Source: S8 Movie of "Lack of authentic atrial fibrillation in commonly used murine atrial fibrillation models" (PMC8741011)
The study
The authors profile several mouse models used to study atrial fibrillation, using ECG, atrial electrograms, histology and optical mapping, to ask how well each represents the human disease. One model is the Cardiac-LKB1 KO mouse (LKB1 flox/flox, αMHC-Cre), which lacks the kinase LKB1 in heart muscle.

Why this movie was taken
Both atria were isolated from a Cardiac-LKB1 KO mouse, superfused at 37 °C and loaded with the membrane potential dye Di-4-ANEPPS. The right atrial appendage was stimulated electrically through stainless steel pin electrodes. Single panel: greyscale image of the preparation with a yellow-to-red overlay; the paper gives no colour key, but it presumably marks the processed dye signal (electrical excitation). Structures are not labelled in the frames, and the stimulus times are not marked. The printed clock runs from 454.300 to 586.850 ms (about 0.55 ms per numbered camera frame); many movie frames are repeats. Scale bar 1 mm.

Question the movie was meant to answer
Where and when does electrical excitation appear in this atrial tissue during stimulation of the right atrial appendage, and does it spread?

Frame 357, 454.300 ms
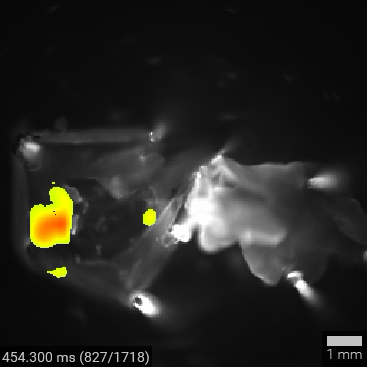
Both atria lie pinned flat as a thin muscle sheet, cut off from ventricles and nerves, so any excitation must come from the pacing electrodes or from atrial cells firing on their own. In a healthy atrium, sodium current depolarizes each myocyte and gap junctions pass current to its neighbours, at about 0.4 mm/ms in paced mouse left atrium (PMC8971487), enough to cross a sheet this size in roughly 20 ms. LKB1 activates AMPK; in other work, loss of atrial AMPK lowers Nav1.5 and connexin-43, slows conduction, and leads to fibrosis and atrial fibrillation (PMC9089788).

The dim, thin lobe is probably the right atrium and the bright lobe the left, judging from the study's other atrial recordings. At 454.300 ms the thin lobe's outer part, probably the paced appendage, is on the falling side of a beat: its Di-4-ANEPPS signal peaked at 325.6 and again at 450.4 ms, 125 ms apart, as pacing near 8 Hz would give. A band beside the bright lobe fired on another schedule, peaking at 288 and 417 ms. What remains is one patch about 1.3 mm wide, strongest at its core, plus a spot near that band and one on the lower rim. The bright lobe has stayed silent through both beats.

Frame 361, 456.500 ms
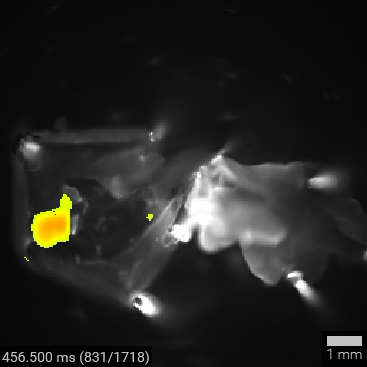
The excited patch is losing signal where it stands, with no wave leaving it. In 2.2 ms a normal atrial wavefront would have covered about a millimetre, yet no neighbouring region lights up and the opposite lobe stays silent. Instead the core weakens steadily and the patch shrinks, mostly from its narrow extension and weaker margins, as expected when a beat past its peak falls below the display threshold.

The myocytes are probably repolarizing: mouse atrial cells have large, fast potassium currents (Ito, IKur) that, in other work, bring the membrane back down within tens of milliseconds. A fading passive response near the electrode, or relaxation of a twitch, could add to the decline.

The two separate spots dwindle alongside the patch, and the one on the lower rim vanishes. Both places also lit up around the previous outer beat, at about 320-330 ms, so they belong to a repeating event and are unlikely to be random noise. Neither spot sends excitation onward.

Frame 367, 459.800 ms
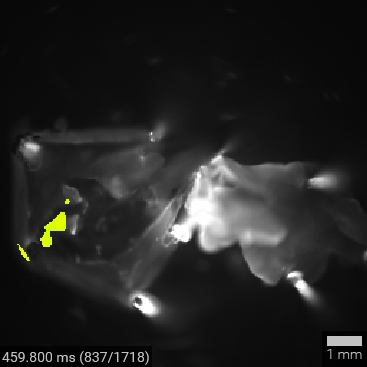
The excited patch is nearly back to its resting level, and nothing has spread from it. Over 3.3 ms its Di-4-ANEPPS signal falls from a strong core to barely above threshold, leaving a narrow, waisted strip about 1.3 mm long and a speck where the extension was. The outer side drops out first. The outer myocytes also peaked about 2 ms before the inner core (448.7 against 450.7 ms), so they may repolarize earlier because they were excited earlier, though a weaker signal there would look similar. The fade fits myocytes repolarizing as potassium efflux overtakes the remaining inward current; passive decay near the electrode is not excluded. The opposite lobe and the tissue between stay silent, so no outgoing wave is detected here.

The isolated spot nearer the midline is gone. By contrast, a thin streak at the preparation's lower outer corner lengthens as the patch fades, then holds, so it does not share the patch's decay. A streak along the same edge followed the previous beat too. Its narrow shape and beat-locked timing suggest a small shift of the muscle edge as it relaxes, or a filtering artifact, more than late excitation.

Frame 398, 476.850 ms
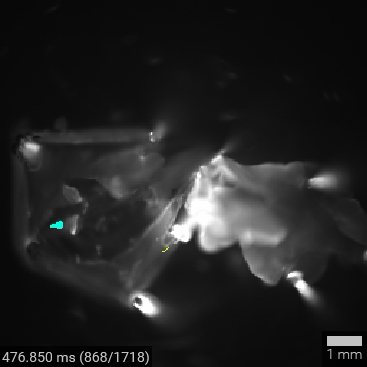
No propagating excitation appears. The last speck of the patch is gone by 460.9 ms and the corner streak by about 463 ms, leaving the thin lobe nearly silent. From 468 ms a different signal appears there, drawn in another overlay class that probably marks deflections of the opposite sign. One spot comes first, above the old patch, then part of the original patch site lights up by 471.350 ms, peaks near 474 ms and shrinks. Both grow and fade in place, without a front joining them.

The patch site made the same opposite swing after the previous beat, peaking at about 351 ms. Both come roughly 24-25 ms after the beat's peak, so this is a beat-locked aftermath, not slow noise. True hyperpolarization is unlikely to explain it, because resting atrial myocytes already sit near the potassium equilibrium potential and have little room to go lower. A filter undershoot after a real response, or muscle relaxing after a twitch, is more plausible. The brighter lobe remains silent apart from specks along its border, so spread between the atria is still not shown.

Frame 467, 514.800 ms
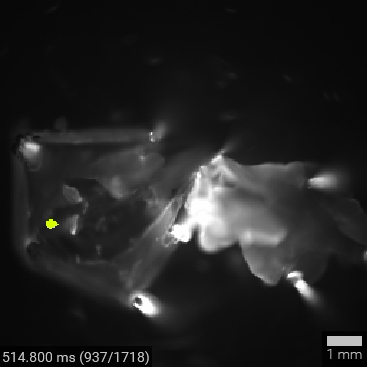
The thin lobe rests electrically, then the same small region begins to respond again. The opposite-sign signal and border specks are gone by about 480 ms, and nothing crosses threshold until 514.250 ms, when a few points light up within the original patch site. By 514.800 ms they form a compact spot about 0.4 mm across, with the original sign.

The same weak spot opened both earlier cycles, and then it came some 43-54 ms before the strong beat at this site. Sodium current depolarizes an atrial myocyte within a few milliseconds, so this spot is probably not the stimulated upstroke itself. A slow rise in membrane potential between beats, a baseline shift left by filtering, or muscle slowly returning to length could each lift the signal just over threshold here. Its return to one place each cycle shows that it is local and tied to the rhythm.

The spot is still confined and the brighter lobe is silent, so nothing has spread so far.

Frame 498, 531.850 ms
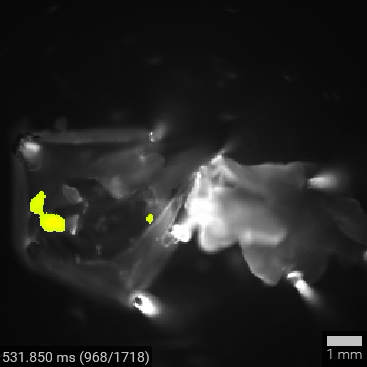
The weak local response grows, shrinks and then gains new territory, without a clear travelling wave. From 514.800 to 520.300 ms the spot widens from about 0.4 to 0.8 mm and its core strengthens, but its margin advances roughly ten times slower than normal atrial conduction. It then loses about 40 percent of its area and holds near that size until 529.100 ms. At 529.650 ms a spot nearly 3 mm inward crosses threshold, and from 530.750 ms an adjoining strip along the lobe's outer side does too, with silent tissue between them and the bright lobe still quiet.

The adjoining strip could be delayed excitation through weakly coupled myocytes, but the inner spot lacks a visible path and comes first. That inner spot also appeared in both earlier cycles, shortly before the neighbouring band fired, so it may belong to the band's own activity and not to the outer patch. The slow, uneven course at the patch still looks like a baseline or mechanical change more than an action potential upstroke, which normally takes a few milliseconds at most.

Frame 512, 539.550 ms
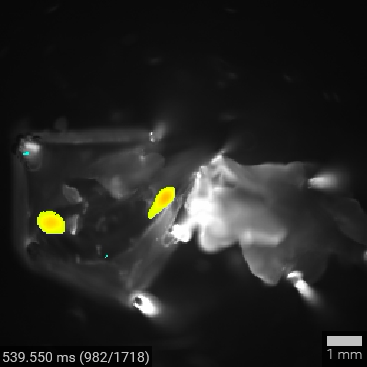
The muscle band beside the bright lobe now fires, fast enough to be excitation. It is silent at 537.350 ms, lit in its middle at 537.900 ms, about 0.9 mm long at 538.450 ms and 1.2 mm long with a strong core by 539.550 ms. It lengthens along the band, as expected if current passes more easily along myocytes, through end-to-end gap junctions, than across them.

This is probably the region's own pacemaker activity. The same preparation, recorded without reported pacing (S7 Movie), fires at the upper end of this band every 137 ms or so, in what the study calls the sinoatrial node (SAN) area, while the outer patch stays silent. Here the band has fired at about 280, 409 and 538 ms, 129 ms apart, whereas the two strong outer beats were 125 ms apart. A wave from the outer site, or a trigger shared with it, should have kept the two in step.

The outer patch strengthens slightly over the same interval, over 3 mm away, with silent tissue between. The adjoining strip and earlier inner spot vanished by 535.700 ms. The bright lobe remains silent.

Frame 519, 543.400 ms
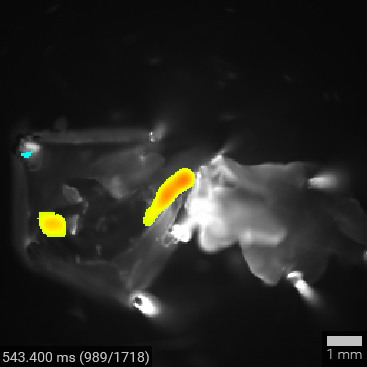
The inner band shows ordered conduction: excitation extends along it toward the bright lobe and slows as it nears the border. Its length nearly doubles, from about 1.2 to 2.3 mm. The end nearer the bright lobe advances about 0.23 mm/ms until 542.300 ms, then slows sharply, while the opposite end creeps. The strong core also shifts that way, so new myocytes are responding and one fixed spot is not merely brightening. The two earlier firings of the band ran in the same direction at nearly the same speed, so this is a repeatable path.

Depolarizing current probably passes along the fibres at about half normal atrial speed. The leading end is entering the area that fires on its own in the S7 recording, the probable SAN area, where calcium-driven upstrokes and sparse gap junctions make conduction slow in other hearts. Reduced coupling or sodium current from LKB1 loss could slow it too, and so could a current-load mismatch where a narrow band meets thicker muscle.

The outer patch holds with slightly trimmed margins and no connection. It is unlikely to be the band's source, given their different rhythms. The bright lobe stays silent.

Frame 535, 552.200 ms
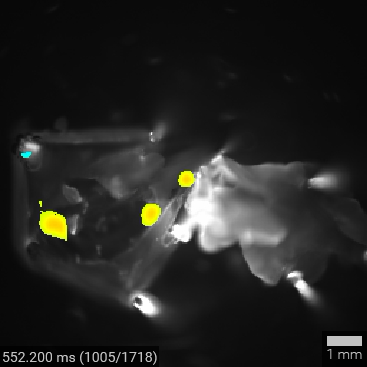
Excitation in the inner band peaks at its upper end, in the probable SAN area at the bright lobe's border, and stops there while the myocytes behind it recover. The strongest signal, spread along the band at 543.400 ms, gathers at the border end by about 546 ms as the middle narrows. By 547.250 ms the middle, which peaked about 4 ms earlier, has dropped out, and the border end then weakens and shrinks. This order fits a short-lived depolarization travelling along the fibres, each stretch repolarizing in turn through potassium currents. The same sequence occurred near 288 and 417 ms, and neither it nor this one entered the bright lobe. That lobe's response may be blocked, or hidden by stronger background.

The band's far end does not fit one passing wave: it persists, then strengthens in place. It may be responding late or separately, but slow drift or twitch motion could also explain it.

The outer patch still holds at a low level, slightly stronger and reshaped. It did not jump when the band fired, so the SAN-area beat does not appear to reach it. After roughly 37 ms this weak signal remains unlike an action potential.

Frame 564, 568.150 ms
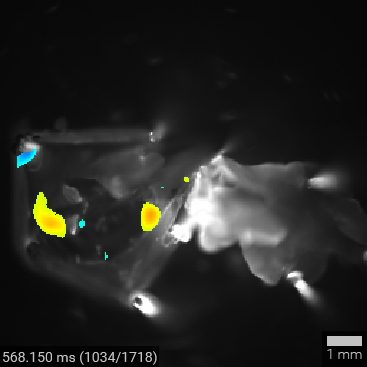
The inner band's myocytes at the bright lobe's border lose their response, while the other two sites stay active without passing excitation on. The border spot holds weakly until about 560 ms, then dwindles to a speck by 568.150 ms. Its strong phase lasted only some 7 ms at half height, followed by a long, weak tail; the adjacent middle stretch lasted under 10 ms in all. The strong phases are therefore similar, as expected for one wave passing both, and the tail may be slow repolarization of pacemaker tissue or residual motion.

The band's far end strengthens slightly in place. The outer patch has now persisted over 50 ms at low strength; its outer-side extension comes and goes, ending broader. Such long, weak plateaus are unusual for mouse atrium, so slow drift or contraction probably contributes.

Opposite-sign signal, present beside the upper corner pin since about 538 ms, strengthens into a streak. It swelled at the same pin before each earlier outer beat and is absent there in the spontaneously beating S7 recording. It may therefore be linked to the pacing or to muscle pulling on its anchor. The bright lobe stays silent, so spread between the atria remains undetected.

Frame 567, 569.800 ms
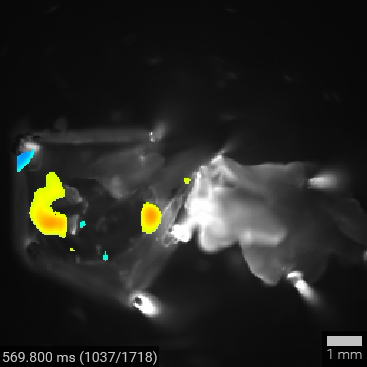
A new beat is beginning in the outer lobe, about 124 ms after the last one rose there. The outer patch's signal climbs after some 50 ms at a low level, and its inward-curving arm gains about 0.5 mm in the first 0.55 ms, close to 0.9 mm/ms and faster than typical mouse atrial conduction. The new tip first shows as a near-separate island on a thin neck; the arm then fills in and widens while its tip barely advances. So fast a jump probably means that weakly responding tissue is crossing the display threshold almost together, and the visible edge is not a reliable wavefront. The upper arm also rose at the onset of the two earlier beats, near 320 and 445 ms, so this is the repeating event and not a random drift. Sodium-driven upstrokes in paced myocytes, smoothed by filtering, are the likeliest source; contraction may add to it.

The arm now bends around a small unresponsive area, but neither end circles it, so this is not evidence of re-entry, the circulating excitation that can sustain fibrillation. The inner band's far end barely changes, and no signal bridges the sites or enters the bright lobe.

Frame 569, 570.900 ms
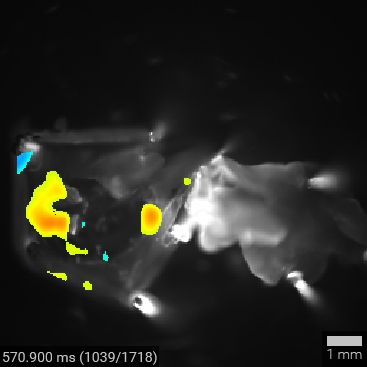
The new beat recruits more of the thin lobe at several separate places, so the visible edges do not trace one front leaving the patch. A speck just beyond the patch grows into a strip about 0.6 mm long and meets the patch only at the end, so the connection forms last. Two islands appear within 0.55 ms along the lobe's lower muscle rim, about 1 mm away, then enlarge. Reaching them from the patch's edge would need nearly 2 mm/ms, several times normal mouse atrial conduction.

The core and the inward-curving arm brighten quickly at the same time. Patch, arm and rim rose within about 2 ms of each other in the two earlier beats as well, some 125 ms apart. That regularity fits a locally captured, probably paced beat whose wave is partly hidden below threshold in dim tissue and smeared by filtering. Twitch is also possible, especially along the rim, where slight motion changes fluorescence. The inner band's far end barely changes, its border end shows only a speck, and the bright lobe remains silent, so this beat is not seen to reach the SAN area or the other atrium.

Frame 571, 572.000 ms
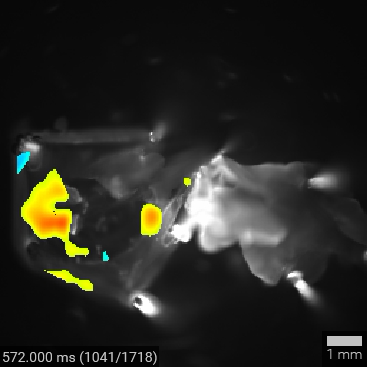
Myocytes across the outer half of the thin lobe continue to gain signal together, which fits the rising phase of a new local beat somewhat better than a slow drift. The patch's core strengthens, its outer margin gains about 0.15 mm in 1.1 ms, and its link to the neighbouring strip thickens. Along the lower rim, the two islands grow toward each other and fuse into a band about 1.5 mm long, while their outer ends barely move. Gap junctions could carry current from both sides into this stretch, but one weak rise crossing threshold last in the middle would look the same.

Opposite-sign signal shrinks beside the corner pin, and a speck near the patch vanishes, as expected if an upward deflection is spreading its influence over this region. The inner band's far end stays almost unchanged, so a whole-field artifact such as lamp fluctuation is unlikely; local twitch is not excluded. The rim remains separate from the patch and the bright lobe silent, so no conducted path between them is shown.

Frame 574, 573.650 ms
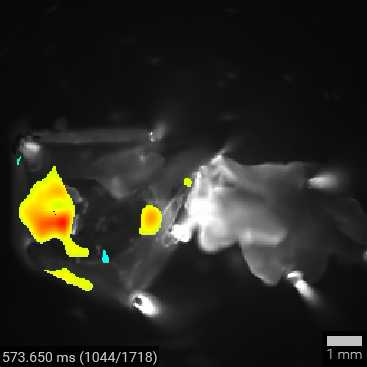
Myocytes inside the outer patch are now responding together, with even the lagging pocket joining in, while recruitment elsewhere in the thin lobe stalls. The pocket's open mouth closes by 573.100 ms and the last gap fills by 573.650 ms, so the area I called unresponsive is late or weak rather than inexcitable. This further argues against re-entry around it. Current entering through gap junctions from the surrounding cells could have depolarized it, but it remains the patch's weakest tissue, so a weak rise crossing threshold last would look the same.

The core strengthens most toward its inner edge, while the outer margin creeps. The rim band and neighbouring strip barely grow, weakening my idea of one shared rise across the outer lobe. A local beat blurred by filtering remains plausible, though twitch is too.

Opposite-sign signal nearly vanishes beside the corner pin but persists in a spot deeper in the lobe. The inner band's far end changes little, and the bright lobe stays silent, so no outward spread is shown.

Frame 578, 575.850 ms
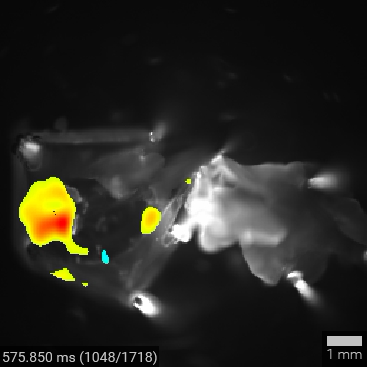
The outer patch's myocytes hold and slightly strengthen their response while the weaker sites around it lose theirs, so the beat is contracting back toward one local focus. The rim band survives until 575.300 ms, then breaks by 575.850 ms into a piece about 0.75 mm long and a speck. The stretch that drops out was above threshold for only about 5 ms, while the other piece persists. In such weakly fluorescent tissue only the crest of a deflection clears the threshold, so this brief display does not measure how long those myocytes stayed depolarized. Weak passive depolarization or twitch could also produce it. The rim showed the same brief crest during the two earlier beats.

The patch's pointed tip withdraws about 0.3 mm and the neighbouring strip thins, yet the core peaks near its inner edge. The upper arm crested near 573.5 ms, before this core, as it did in both earlier beats, so the difference is a repeatable order and not one uniform drift. The inner band's far end shrinks slightly. Opposite-sign signal disappears beside the corner pin but persists deeper in the lobe, and the bright lobe remains silent, so no outgoing wave is detected.

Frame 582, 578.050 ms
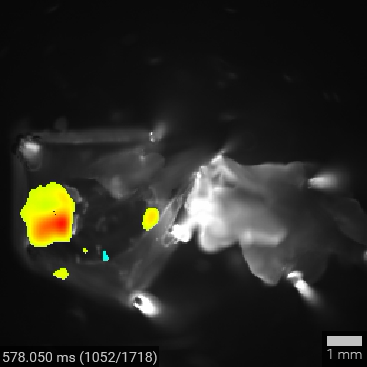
The thin lobe's response has passed its crest, and its weakest myocytes drop out first while the core near the inner edge fades only slightly. The pocket that joined the patch last is now the centre of a widening weak area, and the upper margin recedes about 0.15 mm. The link to the neighbouring strip, also late to form, thins and breaks by 578.050 ms, leaving a speck. At these weak places the last-in, first-out order reflects signal strength against the threshold.

Across the patch as a whole, however, the order is that of a wave: the upper and outer myocytes peaked near 573.5 ms and fade first, and the inner core peaked near 576 ms. The two earlier beats had nearly the same sequence, equivalent to roughly 0.3 mm/ms across the patch, so slow local conduction followed by repolarization through potassium currents is plausible. A contraction sweeping the same way could imitate it. The opposite-sign spot shrinks too, which a twitch relaxing would explain, since movement can shift fluorescence either way.

The rim remnant and inner band's far end also shrink. The bright lobe remains silent, so no spread between the atria is detected.

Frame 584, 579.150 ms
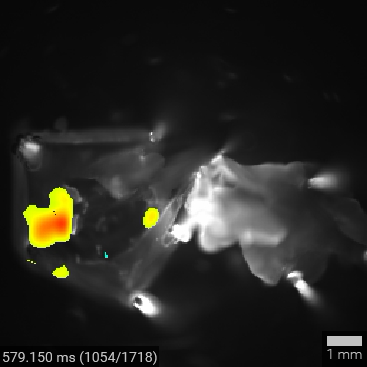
The outer patch's response is subsiding throughout, and its weak pocket drops out from within. A small gap opens there at 578.600 ms, and by 579.150 ms the strip of tissue beyond it has fallen silent too, leaving a notch and the arm along the inner side. The core weakens over the same interval but keeps its position.

The pocket, last to fill at 573.650 ms, stayed above threshold for only about 5 ms. Well-coupled myocytes ringed by depolarized neighbours should be held up by gap-junction current, so a gap starting inside the patch probably marks a weaker signal more than earlier repolarization. Locally poor coupling or fibrosis could also isolate these cells, but cannot be seen here.

The opposite-sign spot keeps shrinking, still compatible with a twitch relaxing. The rim remnant now holds while faint specks appear near the lobe's outer edge, so the decline is not uniform. The inner band's far end barely changes, and the bright lobe remains silent.

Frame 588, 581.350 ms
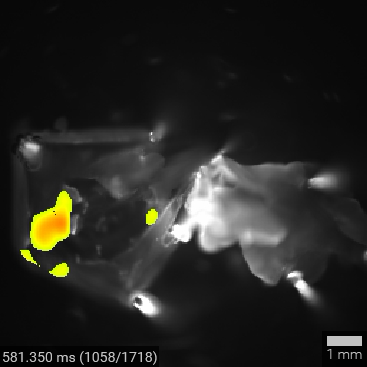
The outer patch's myocytes keep losing their response, but tissue at the lobe's lower outer edge gains signal, so the decline is not a uniform repolarization. The patch's core weakens throughout. Its upper outer corner drops out, its arm narrows, and its lower margin creeps outward by about 0.1 mm. In the two earlier beats the lower margin also peaked last, about 2 ms after the core, so this is probably the tail of the same downward sequence. The creep itself, roughly 0.05 mm/ms, is about ten times slower than normal atrial conduction and says more about threshold crossing than about a front.

The specks seen last time join into a streak by 579.700 ms and reach about 0.6 mm by 581.350 ms, still separated from the patch by silent tissue. Late excitation through dim, poorly coupled muscle is possible. A thin streak hugging an edge while the core fades, however, fits better with slight tissue movement as a twitch relaxes. Such movement cannot be checked, because the grey picture behind the overlay is one fixed image.

The opposite-sign spot vanishes by 579.700 ms and the inner band's far end shrinks, also compatible with relaxation, while the rim remnant holds. The bright lobe stays silent.

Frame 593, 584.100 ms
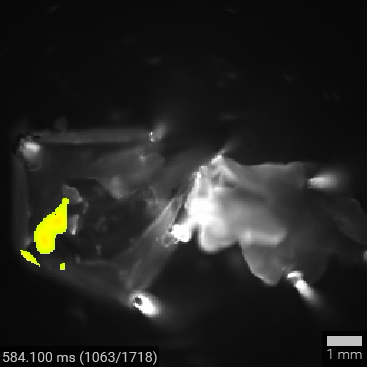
The thin lobe is returning to baseline, with nearly every active site fading and no wave leaving. The patch's core drops from strong to barely above threshold, and the patch narrows most along its lower inner flank, by roughly 0.4 mm. The strongest remaining signal now includes its lower outer part, which peaked late, while the upper outer part, which peaked early, has gone. Myocytes repolarizing in the order in which they were excited would give this pattern.

The inner band's far end is gone by 583.550 ms, after roughly 40 ms above threshold, and the rim remnant dwindles to a speck. The edge streak holds as the rest decline, much as an edge streak accompanied the earlier fades.

The core has now fallen through half its height three times, at 331.6, 457.0 and 582.4 ms, so this site repeats every 125 ms, or 8 times per second. Such an even, round rate suggests that the pacing captures it, although stimulus times are unmarked. Potassium-driven repolarization or a relaxing twitch could each produce the decline. The bright lobe stays silent.

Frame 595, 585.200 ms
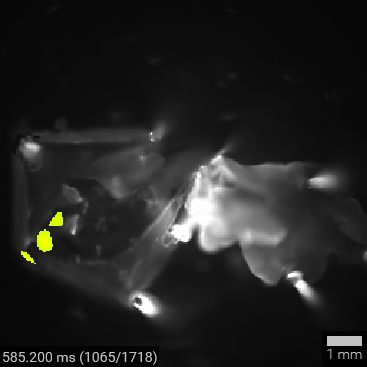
The outer patch's myocytes are almost back to baseline, and the response ends as two shrinking remnants rather than as a wave moving away. The waist of the patch drops out by 585.200 ms, leaving a spot about 0.6 mm long toward the outer side and a smaller piece about 0.4 mm across toward the inner side. These are the two places that were strongest at 584.100 ms, so the split probably reflects a fading signal outlasting at its peaks, not newly blocked conduction.

The beat before this one narrowed to a similar waisted strip 125 ms earlier. Pacing is the likeliest driver, because the same preparation beating without reported pacing shows nothing at this site. The patch has been above threshold for roughly 70 ms, but most of that was a weak foot. Its strong phase lasted only about 11 ms at half height, as in the two earlier beats, which is not too long for a mouse atrial action potential. The weak foot still needs another explanation, such as slow baseline change or motion.

The rim speck vanishes, and the edge streak now shortens to about 0.5 mm. The bright lobe stays silent.

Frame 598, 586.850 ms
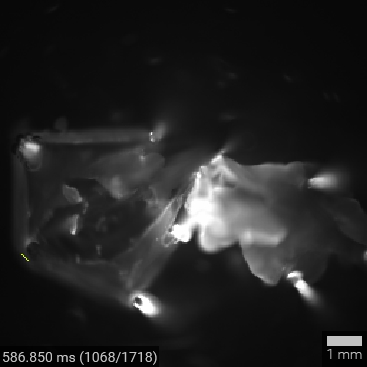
The outer patch's myocytes return to baseline, and their response ends in place without exciting any neighbouring tissue. The inner remnant is gone by 585.750 ms. The outer one collapses around a nearly fixed centre, from about 0.6 to 0.2 mm, and disappears by 586.850 ms. The weaker piece going first fits one fading signal crossing threshold, from repolarization, a relaxing twitch or both. The edge streak thins to a line under 0.3 mm but again outlasts the patch, as after the earlier beats.

Over the whole recording two parts of the thin lobe keep separate rhythms. The outer site beats every 125 ms, probably following the pacing, and the inner band fires every 129 ms toward the probable SAN area. The lag from band to outer beat therefore shortens from 37 to 34 to 30 ms, so neither site drives or resets the other. Conduction block between appendage and SAN area, in both directions, would explain this. Detected excitation never enters the bright lobe. In the study's control atria the opposite atrium lights up clearly, so block is plausible, though strong background fluorescence here could still hide a response.

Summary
Atrial myocytes normally depolarize through sodium current, pass excitation on through gap junctions and repolarize through potassium currents. Here, Di-4-ANEPPS reports two separate local rhythms in the thin lobe, probably the right atrium. The recording begins at 258.5 ms, before the notes, and holds three cycles. The outer site, probably the paced appendage, beats with peaks at 325.6, 450.4 and 576.4 ms, 125 ms apart. The inner band fires first in its middle and then at its upper end, in the probable sinoatrial node (SAN) area, which peaks at 288, 417 and 546 ms, 129 ms apart.

The beat seen at 454.300 ms is already fading and is gone by 460.9 ms. Opposite-sign signals follow until about 480 ms, then the lobe is quiet. A weak foot appears at the outer site at 514.250 ms. The inner band fires from 537.900 ms, conducts toward the bright lobe's border, peaks there near 546 ms and stops. From 569 to 576 ms the outer site gives its next strong beat, with the rim joining, and it is over by 586.850 ms. The bright lobe never responds.

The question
The movie answers this largely. Excitation, if the overlay reports voltage, appears in two places: the outer part of the thin lobe at 8 Hz, as pacing of the appendage would give, and the inner band at its own, slower rate. Each spreads locally. In the band it advances at about 0.2 mm/ms; within the outer patch the peak passes from the upper outer side to the lower inner side at roughly 0.3 mm/ms. No front joins the two sites and neither resets the other, so the beat does not visibly spread from the appendage to the SAN area or back. No spread into the bright lobe, probably the left atrium, is detected. In the control atrial preparation (S6 Movie) a sinus beat crosses to the opposite lobe and is plainly visible there. Stimulus times are unmarked, the grey picture is a fixed image that cannot show motion, and the bright lobe's strong background could hide a small response.

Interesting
1. The two rhythms drift past each other: the lag from SAN-area peak to outer peak shrinks from 37 to 34 to 30 ms. The same preparation recorded without reported pacing (S7 Movie) fires only at the inner band, about every 137 ms. This suggests that SAN area and appendage are electrically dissociated by block in both directions. I am fairly confident of the separate timing over three cycles, less so of block as the cause. Varying the pacing rate with marked stimuli, and microelectrodes at both sites, would test it.

2. The inner band conducts at about half normal speed and ends at the bright lobe's border, the same way each time. Nodal tissue, poor coupling, reduced sodium current or a current-load mismatch could slow or stop it. In other work loss of atrial AMPK, an LKB1 target, lowers Nav1.5 and connexin-43 and slows left atrial conduction (PMC9089788). My confidence in the path is good, in the cause low. SAN markers, connexin and fibrosis staining against control littermates would help.

3. The outer beat's strong phase lasts about 11 ms, but a weak foot precedes it by some 40-55 ms, and the band's far end brightens with the outer beat, about 3 mm away. Slow membrane or baseline change, or motion, could cause the foot. The far end could be reached by hidden conduction or moved by the twitch. Repeating with blebbistatin and unfiltered traces would separate voltage from movement.

